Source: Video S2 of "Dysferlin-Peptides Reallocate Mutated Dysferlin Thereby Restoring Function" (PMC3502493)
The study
Dysferlin is a muscle membrane protein involved in calcium-dependent repair of small membrane wounds; its mutations cause the muscular dystrophy LGMD2B. The authors treat cultured patient myotubes with short peptides derived from dysferlin, coupled to the cell-penetrating peptide TAT, and test membrane repair by laser wounding.

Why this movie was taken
It is the peptide control. The primary human myotubes come from a patient with the dysferlin missense mutation p.G299R and received a TAT-coupled nonsense peptide with no similarity to dysferlin. The green signal is FM1-43, a membrane dye in the bathing solution (2.5 µM, with 2.5 mM calcium) used to report dye entry after wounding. A 2.5×2.5 µm area at the cell edge was irradiated with an argon laser for 37 s. Single-panel confocal view; the methods give 24 images, one every 20 s, after injury. No clock, scale bar or wound mark is visible in the first and last frames.

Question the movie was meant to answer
After laser wounding, does FM1-43 fluorescence in the myotube change, and if so where, when and how much?

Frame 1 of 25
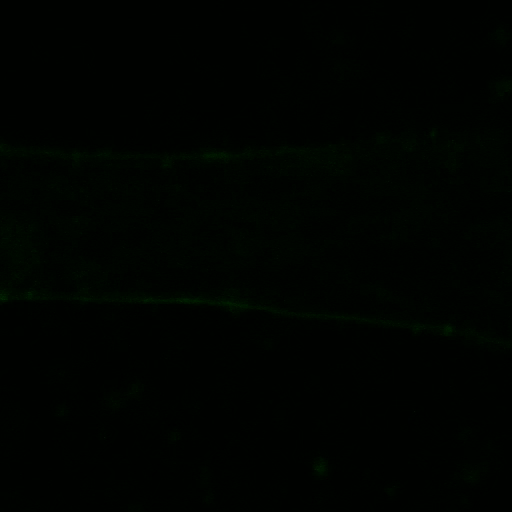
A myotube, the multinucleate cell formed by fusion of myoblasts, spans the field, and its plasma membrane (sarcolemma) still appears to keep FM1-43 out. The dye fluoresces when it inserts into lipid but cannot readily cross an intact bilayer. Here it faintly outlines the two long edges of the cell, while the cytoplasm between them, full of internal membranes that could bind dye, is nearly as dark as the bath. The few brighter points along the edges are probably membrane folds, adherent debris or endocytosed dye.

A laser wound would open a path for FM1-43 to the internal membranes and let in calcium. In healthy muscle, calcium is thought to drive dysferlin, through its C2 domains, to help vesicles and membrane patch the hole within tens of seconds to minutes, which halts dye entry. Cells carrying p.G299R beside a splice mutation make little dysferlin, and it aggregates inside the cell (PMC3274833), so repair may be poor here. The nonsense TAT peptide controls for peptide delivery itself.

No internal dye accumulation marks a wound yet. The lower edge carries a slight haze near mid-length and the upper edge a short brighter patch, but neither has stained cytoplasm beside it, so neither shows a breach. With 25 frames against 24 post-injury images, and first frames without a wound mark in the companion laser movies too, this is probably the pre-wound image.

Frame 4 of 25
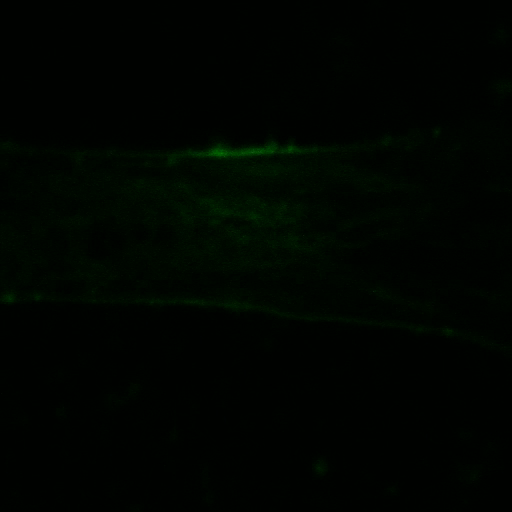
The sarcolemma has probably been breached on the upper edge near mid-length, and FM1-43 is now reaching membranes inside the myotube. That stretch of edge brightens first while the interior stays dark. One frame later it intensifies sharply, and patchy, streaked staining appears in the neighbouring cytoplasm, then strengthens by the current frame. At the stated 20 s spacing, the cytoplasm goes from dark to clearly stained within about 40 s. The opposite edge hardly changes, which argues against a focus or gain shift.

The streaks probably reflect dye binding to sarcoplasmic reticulum and other organelles. Small knobs now project outward from the bright stretch; they could be blebs, or vesicles and membrane gathering at the wound, but FM1-43 cannot tell these apart. Both edges of the cell also shift slightly along its length while debris outside stays put, so the myotube itself moves, perhaps in a brief contraction as calcium enters, though calcium was not imaged. Dye is still accumulating, so there is no sign yet of a complete seal, though continued binding of dye already inside could also contribute.

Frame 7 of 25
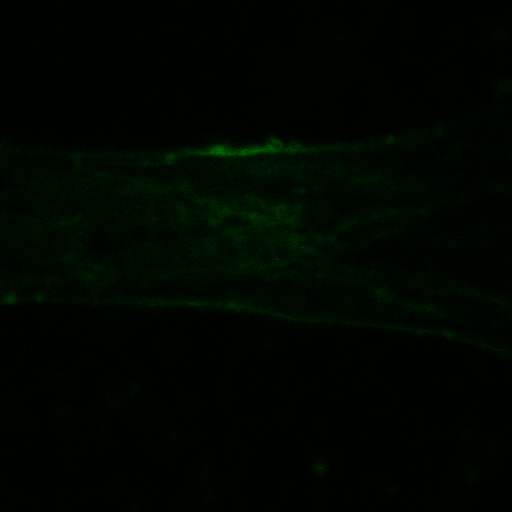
FM1-43 is still accumulating inside the myotube, so the wound is probably still leaking. Over about 60 s at the stated spacing, the stained cytoplasm brightens and extends along the cell in both directions, picking out fine lengthwise strands well away from the injury. The wounded edge itself stays about as bright as before, so the gain is now mostly internal. Dye already inside could be redistributing between membranes, which would look similar without new entry.

The central cytoplasm stains more strongly than the zone just beneath the wound, so brightness probably follows membrane density as well as distance from the breach. That would fit organelle-rich cytoplasm inside a cortex with fewer dye-binding membranes. Small dark ovals within the stain could be vacuoles, lipid droplets or parts of nuclei.

The knobs at the wound become rounder, and one now looks hollow with a stained rim. This favours membrane-bounded blebs over a solid vesicle clump, but does not show repair.

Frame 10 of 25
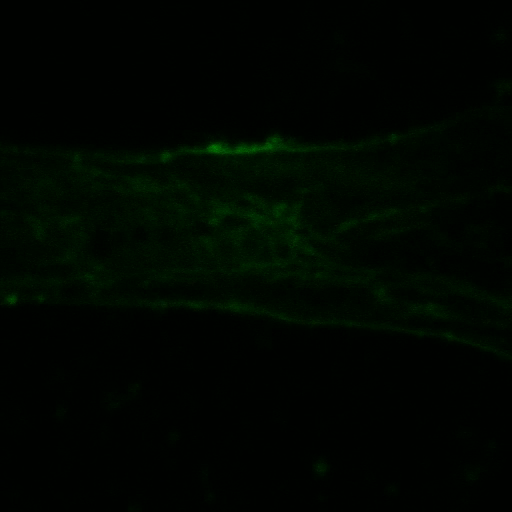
FM1-43 staining is still spreading through the myotube's internal membranes, but more slowly than in the first minute after the breach. Over about 60 s at the stated spacing, the central network brightens by only about a tenth, while the cytoplasm and lengthwise strands farther from the wound gain about a third and can be followed farther along the cell. Central membranes may be nearing equilibrium with the local dye while more distant ones are still filling. A slow leak would produce this, but so would dye already inside moving along or between membranes, so slowing alone is not evidence of a seal. The crisper network could partly reflect a small focus change.

The wounded sarcolemma keeps about the same overall brightness but becomes more beaded. The smallest bleb, the one with the hollow rim, fades over these frames, through retraction, shedding or leaving the focal plane. The larger knob next to it grows outward, standing about a third taller, while the main knob at the other end of the bright stretch stays low and begins to slide away along the edge. The knobs do not merge into an obvious cap, so the movie shows local membrane remodelling without identifying a repair patch.

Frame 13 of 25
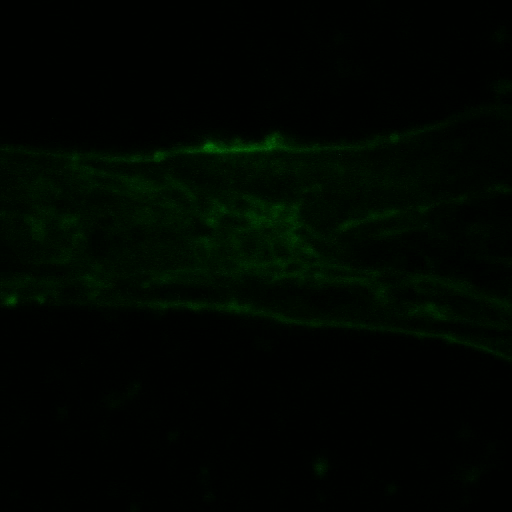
FM1-43 uptake has nearly levelled off near the wound but continues farther away. Over about 60 s at the stated spacing, the central membrane network barely brightens, while cytoplasm and strands toward the end of the cell opposite the sliding knob gain a further 13 to 18%. Central membranes may be near equilibrium with the dye, and distant ones are still filling, either from a small remaining leak or from dye passing along membranes already stained. Since stained membranes would retain dye after closure, the central levelling cannot establish repair.

The wounded sarcolemma is still changing mechanically. Its two main knobs separate steadily: one slides along the cell together with a bead beyond it, while the other hardly moves and keeps growing outward. The segment between them lengthens by about 7% and looks slightly thinner and less intense. Cytoskeletal tension may be stretching this stretch of edge, or membrane may be added to it; the knobs had not visibly drawn together beforehand, so recoil from a pucker is less likely. Nearby internal membranes shift less, which argues against simple stage drift. The knobs are spreading apart rather than gathering into a visible cap.

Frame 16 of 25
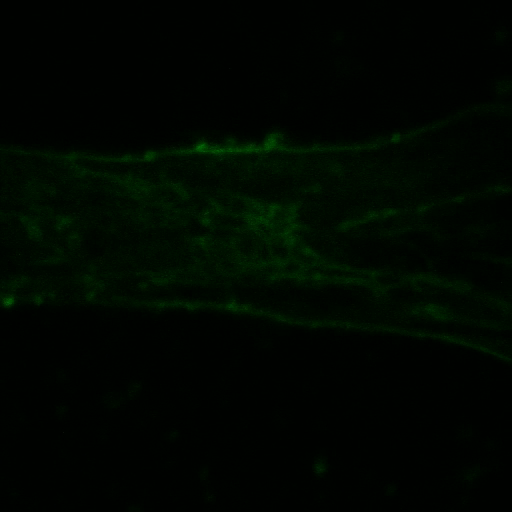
FM1-43 staining inside the myotube now rises only slowly. Over another 60 s at the stated spacing, the central network gains about 5% or less, while the far cytoplasm still brightens by about a tenth. Near-equilibrium binding through a small persistent opening would look much the same as slow redistribution after closure.

The wounded cortex is still deforming. The sliding knob and the bead beyond it move farther along the cell while the other knob barely shifts, so the segment between the knobs lengthens by about another tenth and its bright line weakens. Farther along the same edge, a fixed-looking junction moves much less, so the stretch between it and the bead shortens. The movement is not confined to the sarcolemma: internal membranes on that side shift the same way, by roughly half as much. Such uneven displacement fits a pull by the cytoskeleton or by the cell beyond the field better than drift. Stretching would dilute membrane-bound dye, and the total stain at the wound hardly changes while its line dims, so the dimmer edge need not mean membrane loss or repair.

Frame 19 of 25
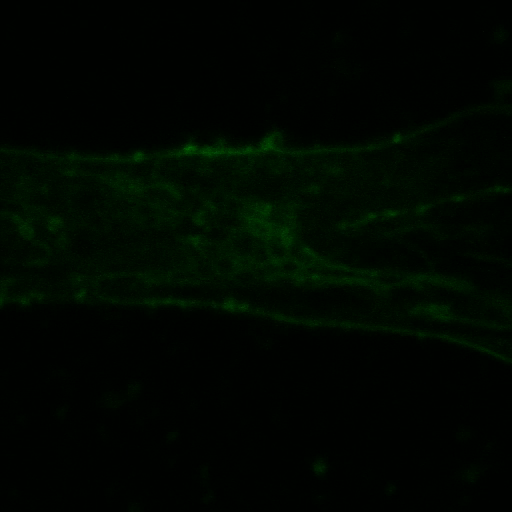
The myotube is now being drawn along its length on one side of the wound, faster than before, while FM1-43 staining inside creeps up by only a few percent, and the central network holds its brightness though it looks softer. The sliding wound knob and the bead beyond it move together, and beads on the opposite, unwounded edge shift a similar distance the same way, one of them out of view. Well away from the wound, internal membranes on that side nearly keep pace with the edges; beside the wound they follow by about half as much, and the other half of the cell hardly moves, so this is not stage drift.

This makes a purely local relaxation of the wounded cortex unlikely: contraction or retraction of the cell beyond the field is probably stretching this region, perhaps driven by calcium that entered through the wound, though calcium was not imaged. The segment between the knobs lengthens by about 13% and its line becomes dimmer and more beaded, as stretching or bleaching would produce. The nearly stationary knob continues to grow outward and now has a hooked, hollow-looking tip, which favours a bleb over a solid clump. No cap forms, and whether the wound has sealed remains unresolved.

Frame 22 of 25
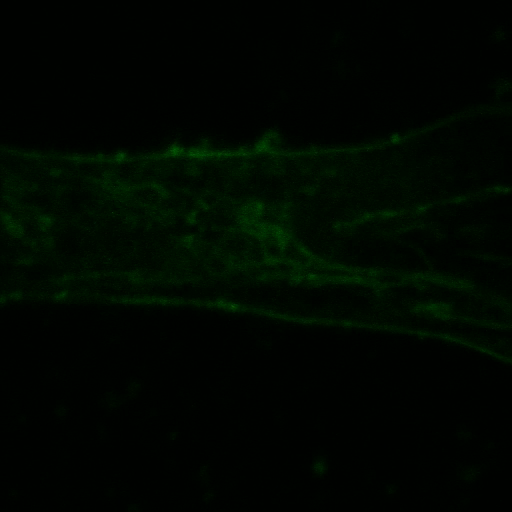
The myotube is still being drawn lengthwise on the same side of the wound, a little faster than before, while FM1-43 staining inside rises by only about 3%. The sliding knob, the bead beyond it and a bead on the unwounded edge all shift by similar amounts. The other knob has begun to follow, by a little over a quarter as much, and the far half of the cell moves only slightly. The segment between the knobs lengthens by about another 13%.

Internal membranes well away from the wound on the moving side travel about two thirds to nearly all the distance of the edges, and those beside the wound about half. The displacement thus falls off gradually along the cell, as expected if the whole cell is being stretched from that end, and the cortex outruns the interior mainly beside the wound, where the sarcolemma may have come loose from its support. A contracting or retracting end outside the field remains the likeliest source.

Despite this stretching, no second wave of dye entry appears, so there is no sign that the wound is reopening widely. A small leak into already stained membranes could go unseen, and no distinct repair cap has formed.

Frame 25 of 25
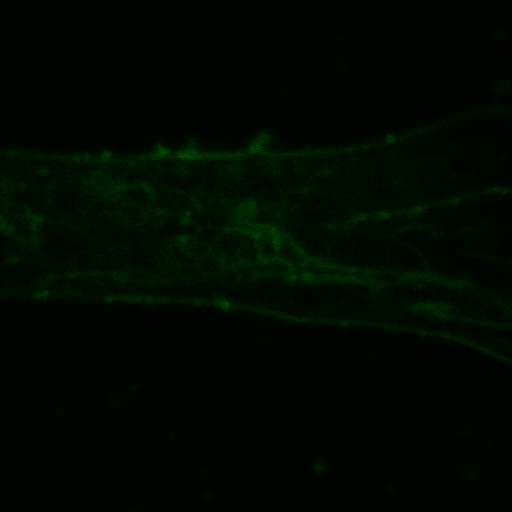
The pull on the myotube now passes well beyond the wound. The sliding knob and the bead beyond it continue at roughly their earlier pace, and the other knob follows by almost half as much, a larger share than before. Edge and internal membranes in the far half now shift the same way by smaller amounts, while debris outside the cell stays put, so the cell itself is moving. The segment between the knobs lengthens by only about 8%, and its membrane resolves into a separate clump and a thinner line. Slack in the cortex is probably running out, passing tension to the other half. Since the spread began, this segment has lengthened by about 70%, but the stretches of edge on either side of it by only about 15%, so the wounded sarcolemma seems to be the weak, yielding part.

FM1-43 inside shows no renewed burst, only a rise of about 5%, and no visible cap. Over the whole movie, dye entered at one edge, spread quickly inward and lengthwise for roughly two to three minutes, then crept up slowly, mostly far from the wound. Such prolonged uptake fits slow or deficient repair in this control-peptide patient cell, but a small leak and redistribution of trapped dye after late sealing cannot be told apart from the dye alone.

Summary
The sarcolemma normally keeps FM1-43 out, while the myotube's internal membranes can bind the dye if a wound admits it. Frame 1 is probably the pre-wound image, and its gap to frame 2, which includes the 37 s irradiation, is not known, so times here run from frame 2 at the stated 20 s spacing. One edge is already brighter at that point, with a dark interior. The neighbouring cytoplasm stains within 20 s, and staining then spreads inward and lengthwise. The rise slows by about 160 s. Central membranes then change little, but distant ones keep gaining slowly until the end at 460 s. Sarcoplasmic reticulum and other organelles probably hold much of this dye.

The wounded cortex forms outward knobs that do not gather into a recognisable cap; one fades early and another keeps growing outward. From about 100 s to the end, the cell is pulled lengthwise on one side, and the segment between the two main knobs lengthens by about 70%. In healthy muscle, dysferlin is thought to support calcium-triggered resealing. Slow repair would fit this patient cell, but dysferlin, calcium and the seal itself were not imaged.

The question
Yes, FM1-43 fluorescence increases, first at one edge and then in the cytoplasm beneath and along the cell. Frames 1 and 2 give the dark interior baseline, frames 2 to 4 show entry, frame 7 the spread, and frames 10 to 13 the slowing. After subtracting the bath, interior brightness rises about 8-fold over frame 1, or 11-fold over the slightly dimmer frame 2. These are displayed values, so the true fold change may differ. Half of the rise is reached by about 60 to 80 s. It does not become fully flat: from frame 13 to 25 the interior as a whole gains about a fifth more, and the far end about two fifths, while debris outside changes by about 5% or less. The wound line itself dims as it stretches, with its total stain roughly conserved.

The movie answers where and when clearly, and how much in relative terms. It cannot show whether the wound sealed, because bound dye remains after closure. In the companion movies, an untreated p.G299R cell also fills with dye, whereas a normal cell and one given peptide A2 keep most stain in a dense mass at the wound, with a much smaller rise inside. This agrees with earlier FM1-43 wounding of dysferlin-deficient myotubes (PMC3274833) and suggests that the nonsense peptide did not rescue repair, but it is one cell each, with imaging settings I could not compare.

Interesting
1. The wounded segment stretches by about 70% while the edge on either side gains only about 15% (frames 7 to 25), without an obvious new burst of dye. A distant end may be contracting or detaching, and the injured cortex may be mechanically weak. The movement is clear, its cause uncertain. Wide-field imaging with a calcium indicator, with and without a myosin inhibitor, would test this; adding a second impermeant dye late would reveal any remaining leak.

2. The knobs behave differently. The hollow-rimmed one in frame 7 fades by frame 10, while its neighbour roughly doubles in height from frame 7 to 23 and gains a hooked, hollow-looking tip. Round hollow blebs also grow at the wound of the untreated patient cell. Blebs are therefore likelier than a cap, which in laser-damaged human myotubes is a dense mass of disorganised membrane (PMC8877144), but shedding membrane or stalled vesicles remain possible. Labelled annexins and ESCRT-III, followed by correlative electron microscopy, could distinguish these.

3. The central network looks coarser by frame 25, with stained loops around dark spaces. Organelles may be swelling or fragmenting after calcium entry, but stretching or a focus change could look similar, so confidence is low. Z-stacks with reticulum and nuclear markers, in normal and low calcium, would help.

